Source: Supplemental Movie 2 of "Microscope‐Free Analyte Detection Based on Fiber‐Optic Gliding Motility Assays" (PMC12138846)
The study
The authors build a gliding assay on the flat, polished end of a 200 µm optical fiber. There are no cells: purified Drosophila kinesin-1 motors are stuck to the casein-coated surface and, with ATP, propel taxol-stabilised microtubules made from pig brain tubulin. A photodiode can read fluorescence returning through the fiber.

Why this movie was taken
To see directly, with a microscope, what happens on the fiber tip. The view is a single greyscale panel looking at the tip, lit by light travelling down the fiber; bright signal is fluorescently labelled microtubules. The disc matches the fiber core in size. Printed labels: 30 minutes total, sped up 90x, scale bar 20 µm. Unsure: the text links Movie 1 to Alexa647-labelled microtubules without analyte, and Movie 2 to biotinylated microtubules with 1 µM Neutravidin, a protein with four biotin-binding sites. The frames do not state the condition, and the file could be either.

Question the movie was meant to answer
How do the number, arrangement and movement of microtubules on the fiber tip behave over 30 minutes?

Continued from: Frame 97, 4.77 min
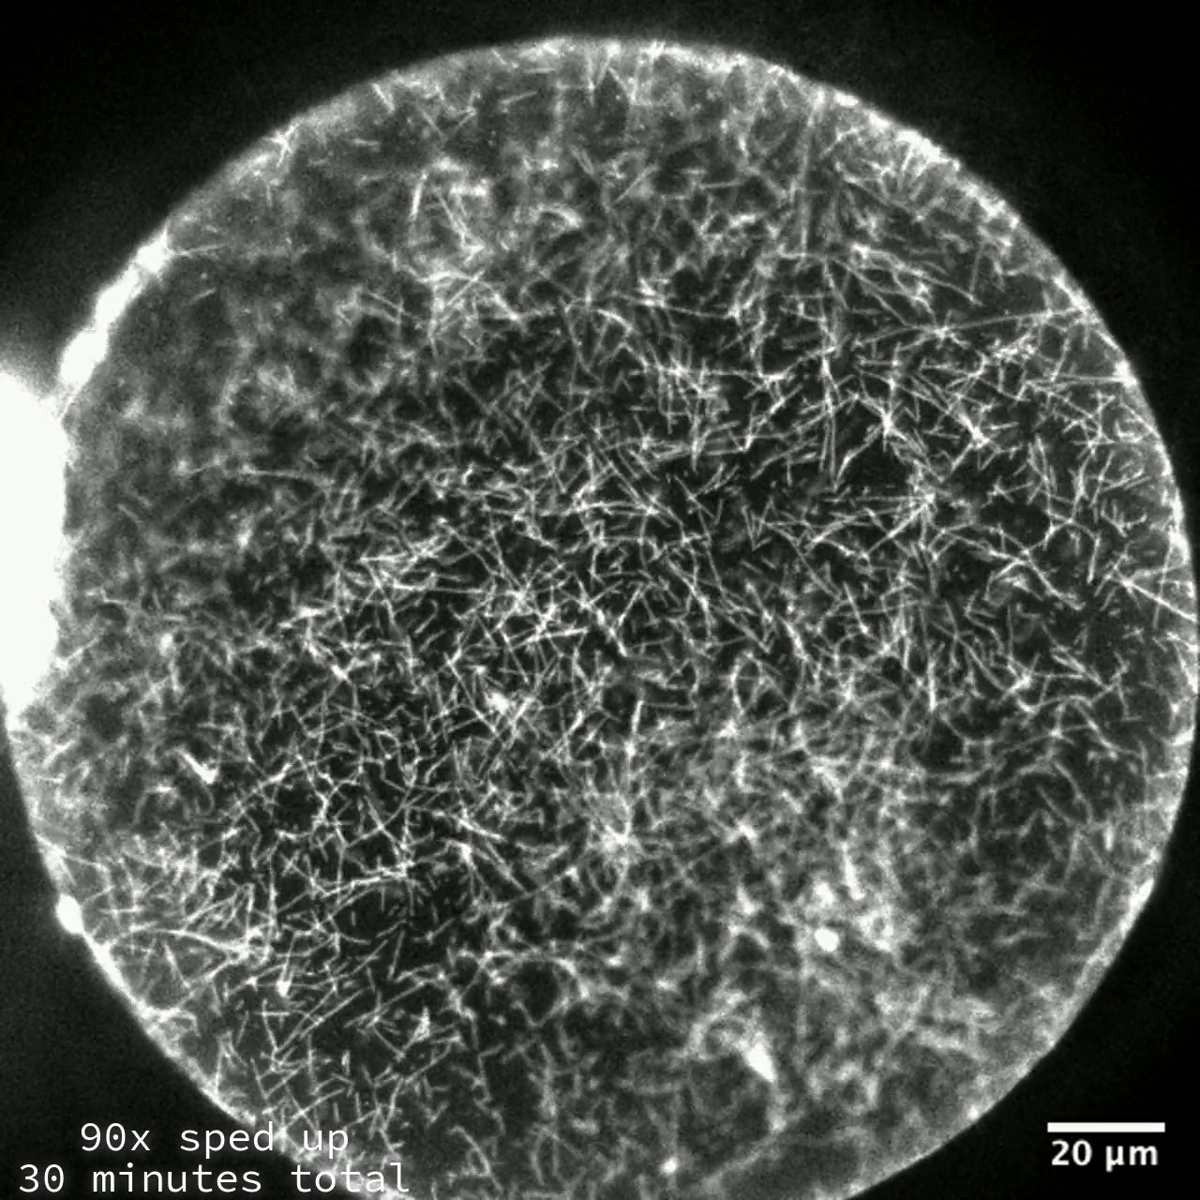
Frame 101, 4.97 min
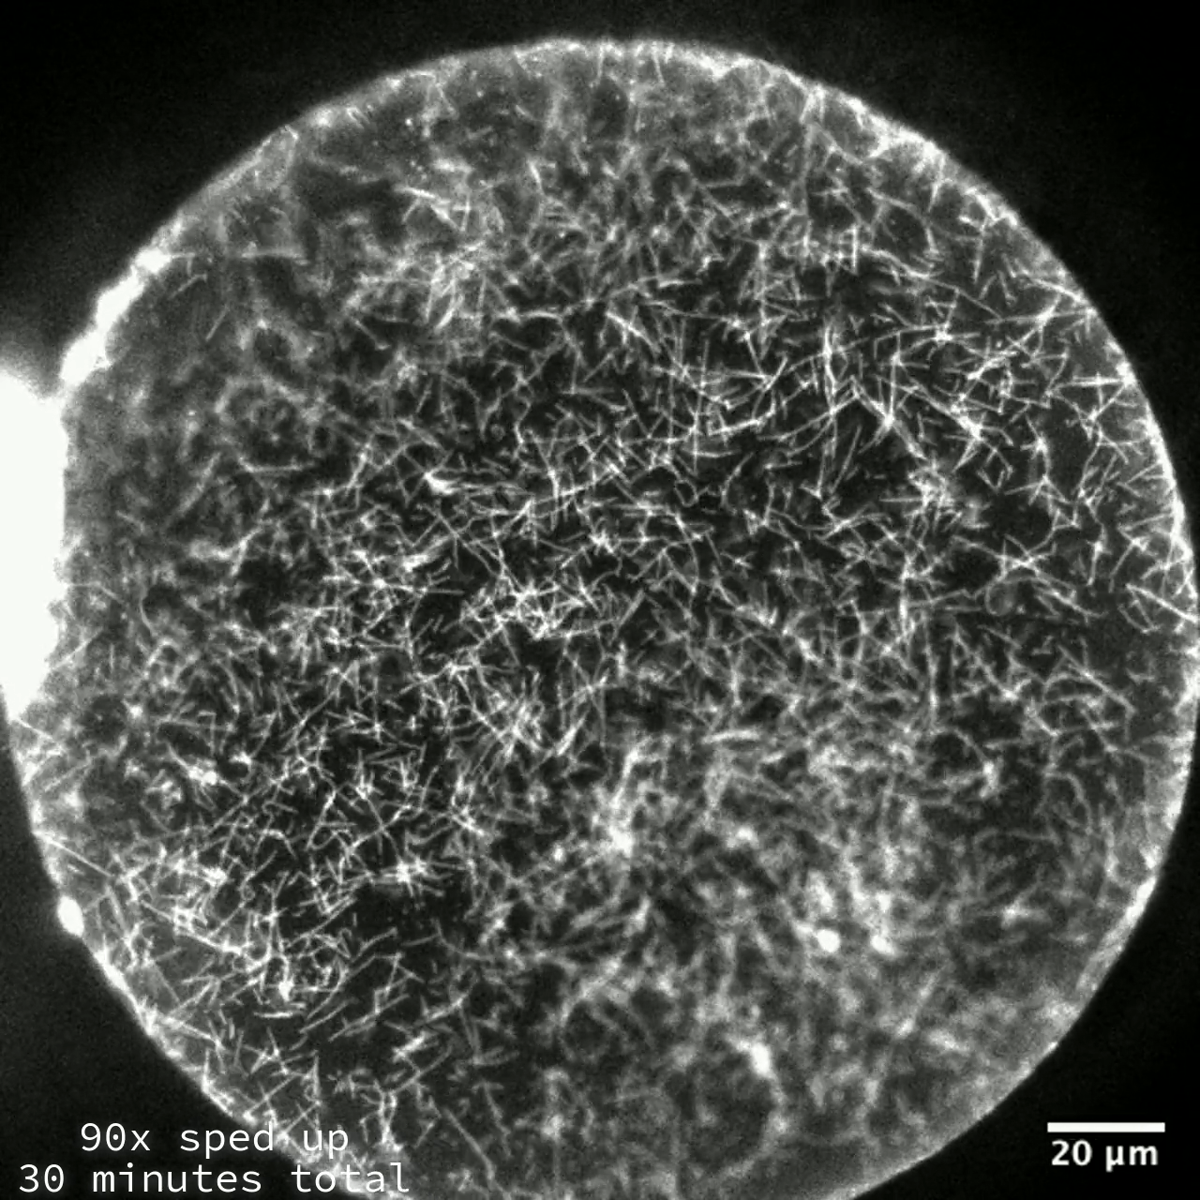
The kinesin carpet is making and breaking small gatherings within seconds, while a few lower-tip clusters hold their places. Left of centre, crossing filaments crowd into a dense tangle by 4.87 min that remains through 4.97 min. Just below it, a bright knot disperses in the first 6 seconds, and another knot appears above the tangle by 4.92 min. The rim barely shifts, so these are local rearrangements. Motors probably bring filaments together and pull some apart again before they stick firmly.

The star-shaped node below centre instead stays put throughout and looks somewhat denser, as do the round spot and compact clump near the former dark patch. Entanglement, stuck aggregates or inactive motors could each hold such clusters, and 12 seconds cannot separate them. Near the upper right, two nodes also keep their positions while loose filaments around them change.

Filaments still cover the former dark patch, so that spread was not momentary. Softer focus there prevents judging their motion, and overall number does not clearly change within these 12 seconds.

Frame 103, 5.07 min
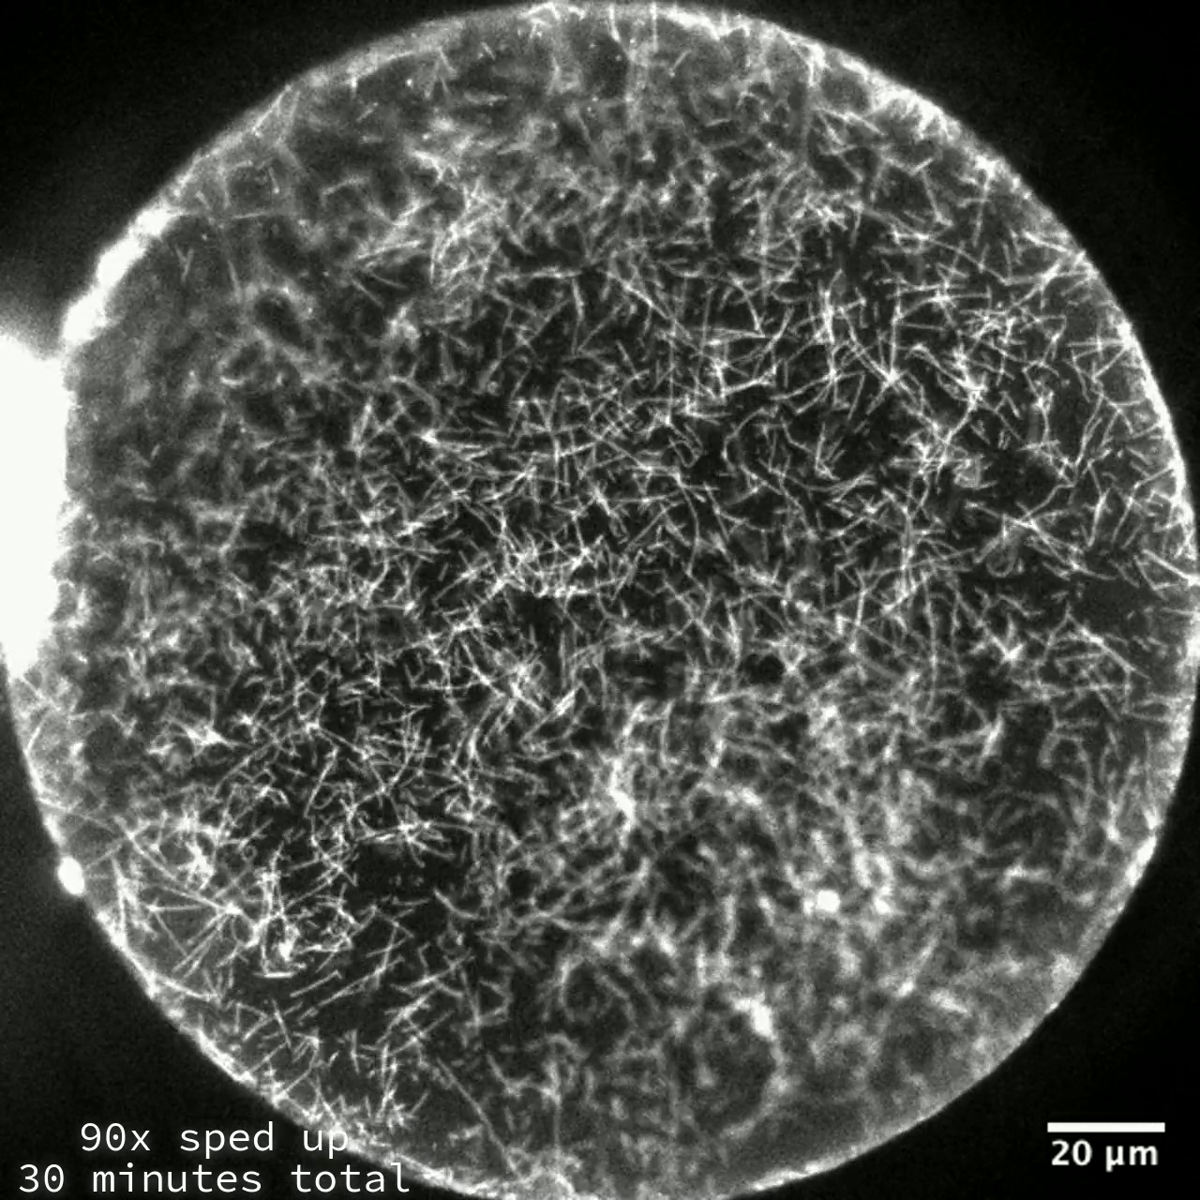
The kinesin carpet remodels loose filaments while many others stay recognisable. In these 6 seconds the whole fiber shifts by about 7 µm. With that allowed for, the upright strand, several crossings toward the right rim and the star below centre still match. The tangle left of centre and the knot above it also remain, though filaments around them have rearranged. At this carpet's pace of about 0.4 µm/s a filament moves only about 2 µm in 6 seconds, so a match can mean slow gliding along its own line as well as a stall; crowding or inactive motors could stop some of them.

Elsewhere, turnover is fast. A many-armed star in the lower-left interior comes apart, while near the lower-left rim several straight strands, up to about 15 µm long, now meet at a point. Probably gliding filaments collided or lined up there. Toward the upper-left rim some single filaments in the softer mesh are replaced, but one straight filament keeps its place, so motion there is mixed too.

The round spot and the compact clump below it follow the fiber, consistent with stuck aggregates. Overall number does not clearly change within these 6 seconds.

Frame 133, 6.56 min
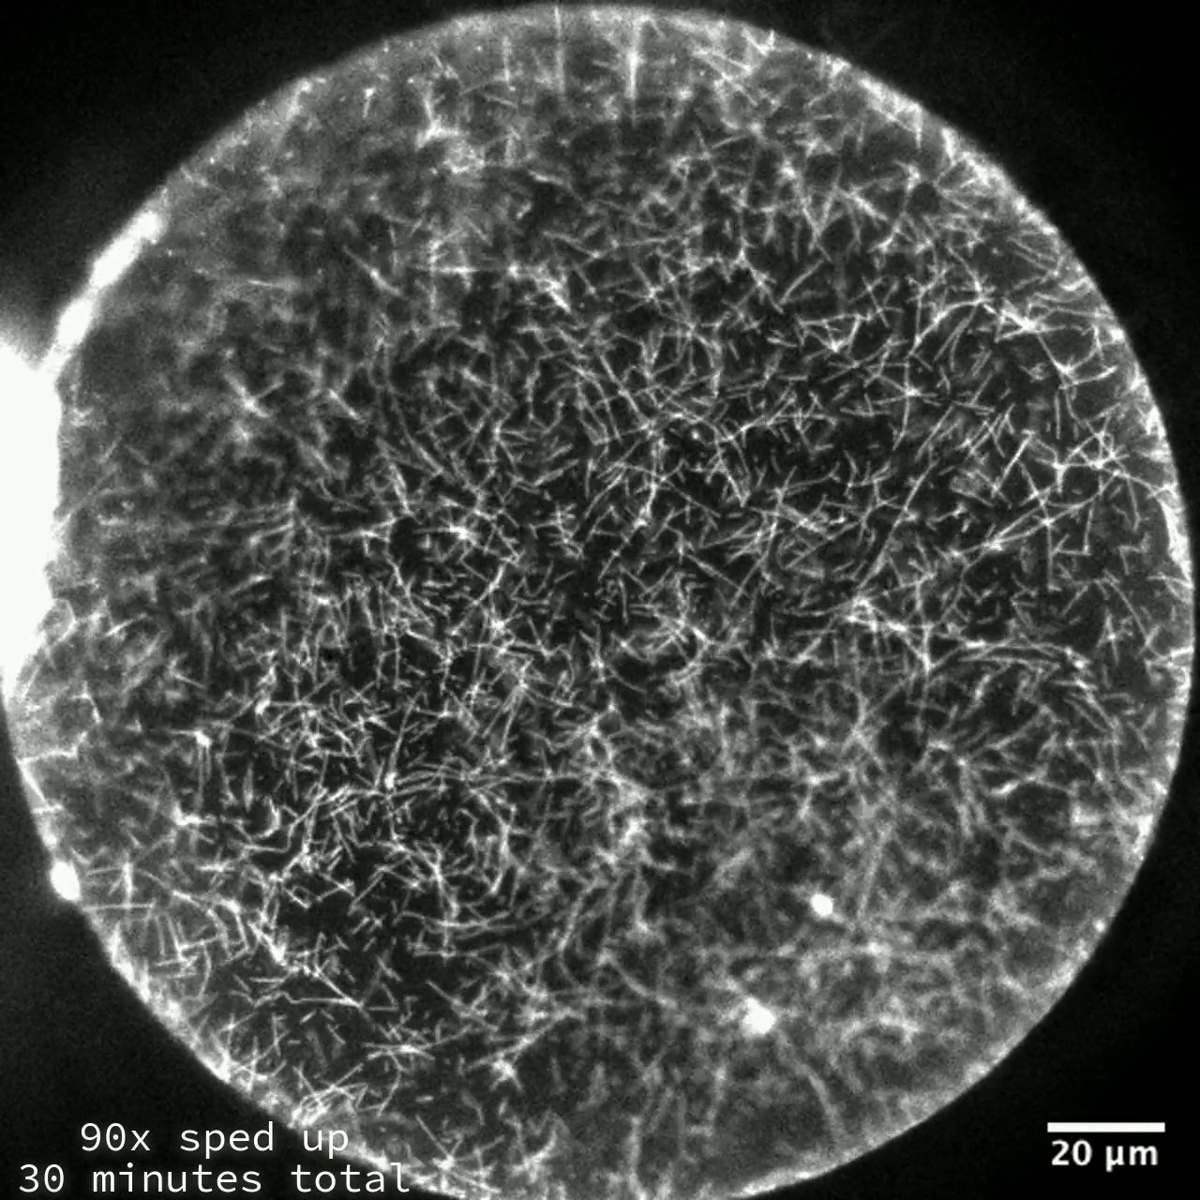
The kinesin carpet keeps replacing the arrangement of loose microtubules across the tip, including the lower right. Focus shifts there by 5.81 min and resolves the haze around the round spot and compact clump into mostly individual filaments. They cross at all angles and are much like those elsewhere, so the mesh was not mainly thick bundles, and its sharpening is not landing. Their arrangement differs again by 6.06 min, consistent with gliding. A strip beside the rim stays too soft to judge.

The tangle left of centre and the upright strand toward the right rim are gone by 6.56 min, so those slow groups were temporary. The star below centre loosens from about 5.56 min, leaving only a diffuse gathering. Toward the right rim, filaments instead form a V-shaped junction with an arched strand, which holds from 6.31 to 6.56 min. Probably they collided and aligned there, though weak links could prolong contact.

The round spot and compact clump remain, supporting stuck aggregates. Overall number has not clearly changed.

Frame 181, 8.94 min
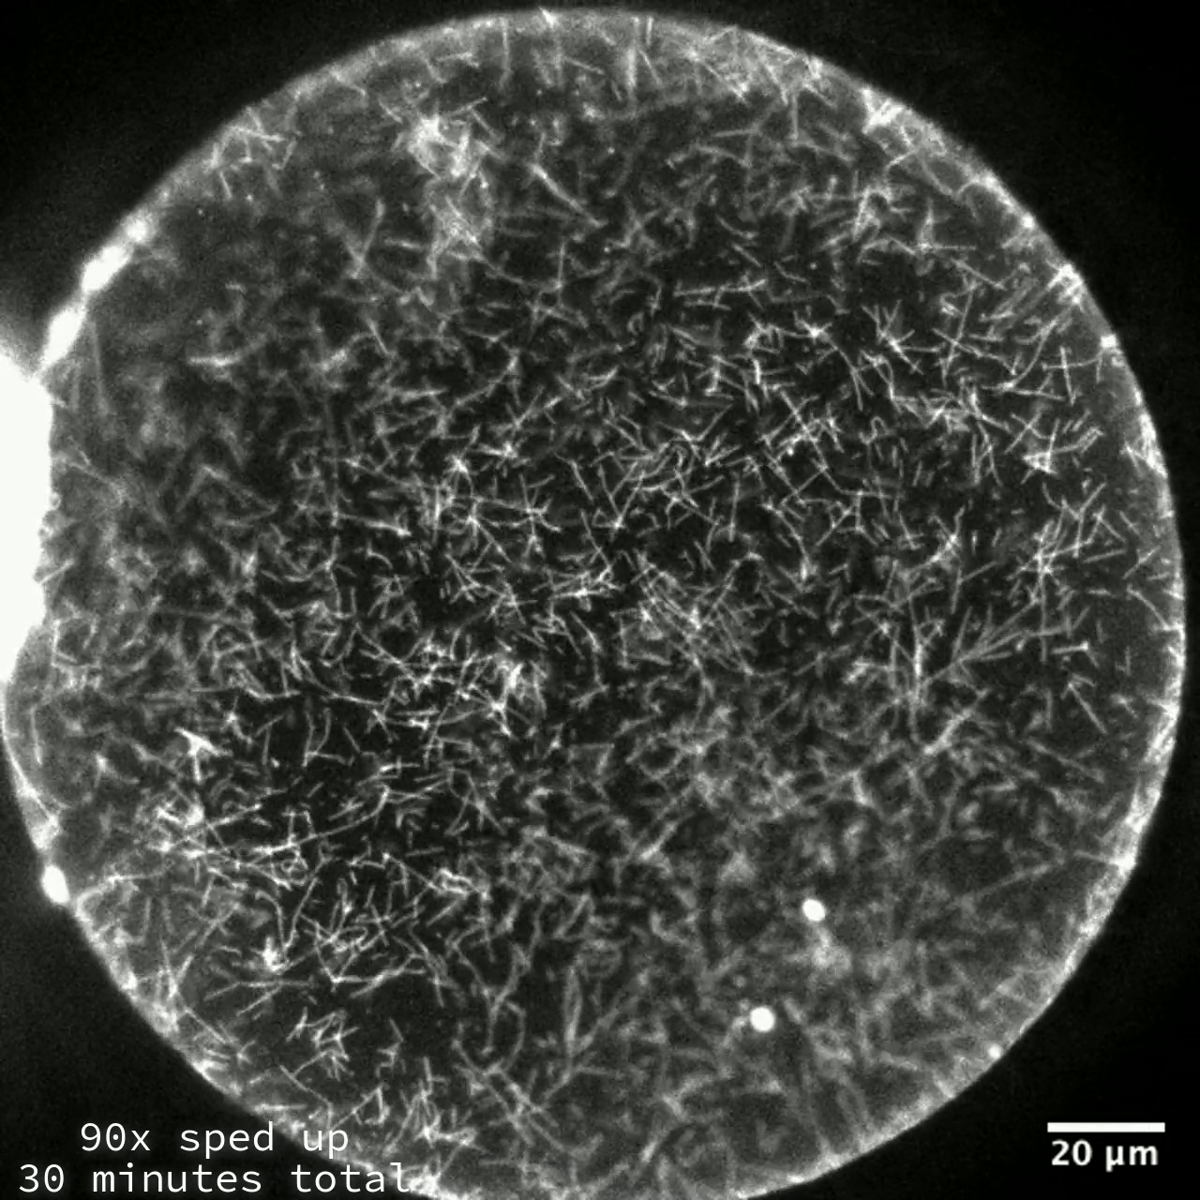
The kinesin carpet continues to remake the loose microtubule network, but a few nodes now outlast this turnover by minutes. In the lower-left interior, a small knot, faint at 6.56 min and distinct by 6.95 min, keeps its place to within about half a micrometre through 8.94 min while the filaments around it are replaced. A second node near the left rim also stays and ends as a many-armed star. Such lifetimes exceed the tens of seconds that crowding explained earlier, so a stuck core probably catches passing filaments; an aggregate or inactive motors could form it.

Toward the upper-left rim, a diffuse gathering becomes denser and spreads inward by 8.54-8.94 min, suggesting slow accumulation, although focus may contribute. The arched strand toward the right rim is gone, however, and the filaments near its junction form a star by 8.15 min, then a looser fan.

The compact clump loses its ragged fringe, leaving a round core, so probably only that core was stuck. The sharp central region is more open: in areas of equal sharpness, filament length per area drops by about a fifth over this interval, to roughly half of its starting level. Focus therefore does not explain it, and filaments have been lost. Gliding itself stays near 0.3-0.35 µm/s, so the motors are not failing.

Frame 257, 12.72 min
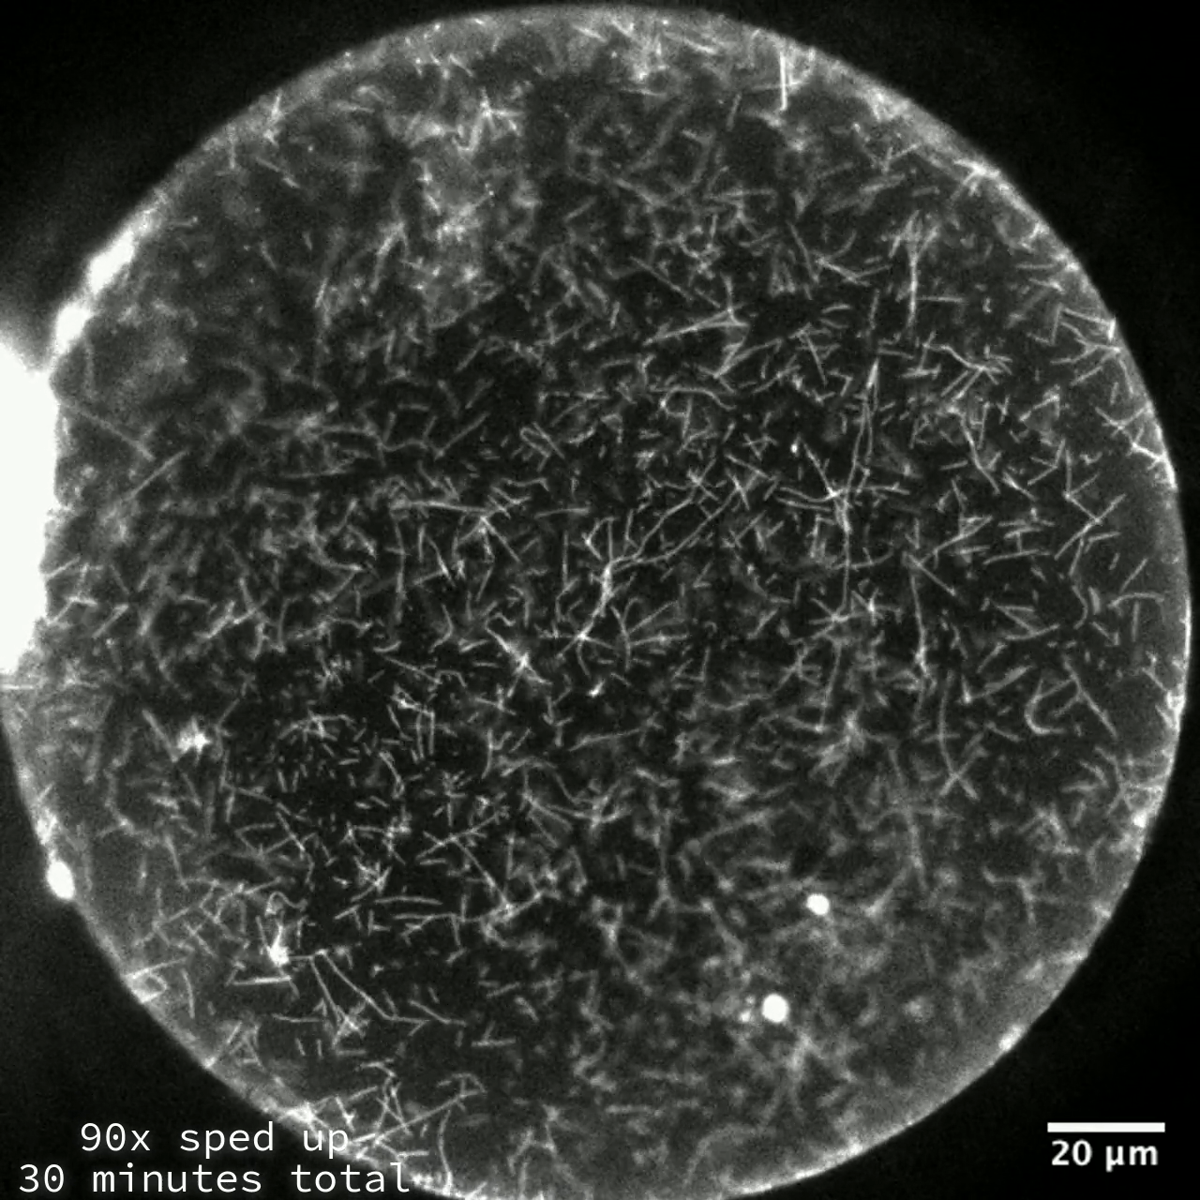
The kinesin carpet now carries a sparser population of microtubules, moving at about 0.35 µm/s as before, while some filaments join into long strands. In the lower-left interior, dark gaps widen and many pieces are only about 2-4 µm long by 12.72 min. In equally sharp areas, filament length per area falls by another fifth, to less than half of the start, so loss continues. Filaments seem only slightly shorter than at 8.94 min; the many short pieces partly reflect fewer crossings joining neighbours by eye. Motor-driven breakage or light damage could add short pieces, which fewer motors hold and which should detach more easily; I saw neither step. About a quarter of the isolated filaments hardly move over 6 seconds, so a stalled minority exists beside the gliding majority.

The knot in the lower-left interior and the node near the left rim keep their places and look more compact and brighter, supporting stuck cores that catch passing filaments. A star left of centre, strong at 10.18-10.83 min, has shrunk to a remnant by the end. By 12.72 min, branched strands up to about 40 µm long run through the centre and right of it, probably several filaments joined or aligned by ordinary sticking and collisions.

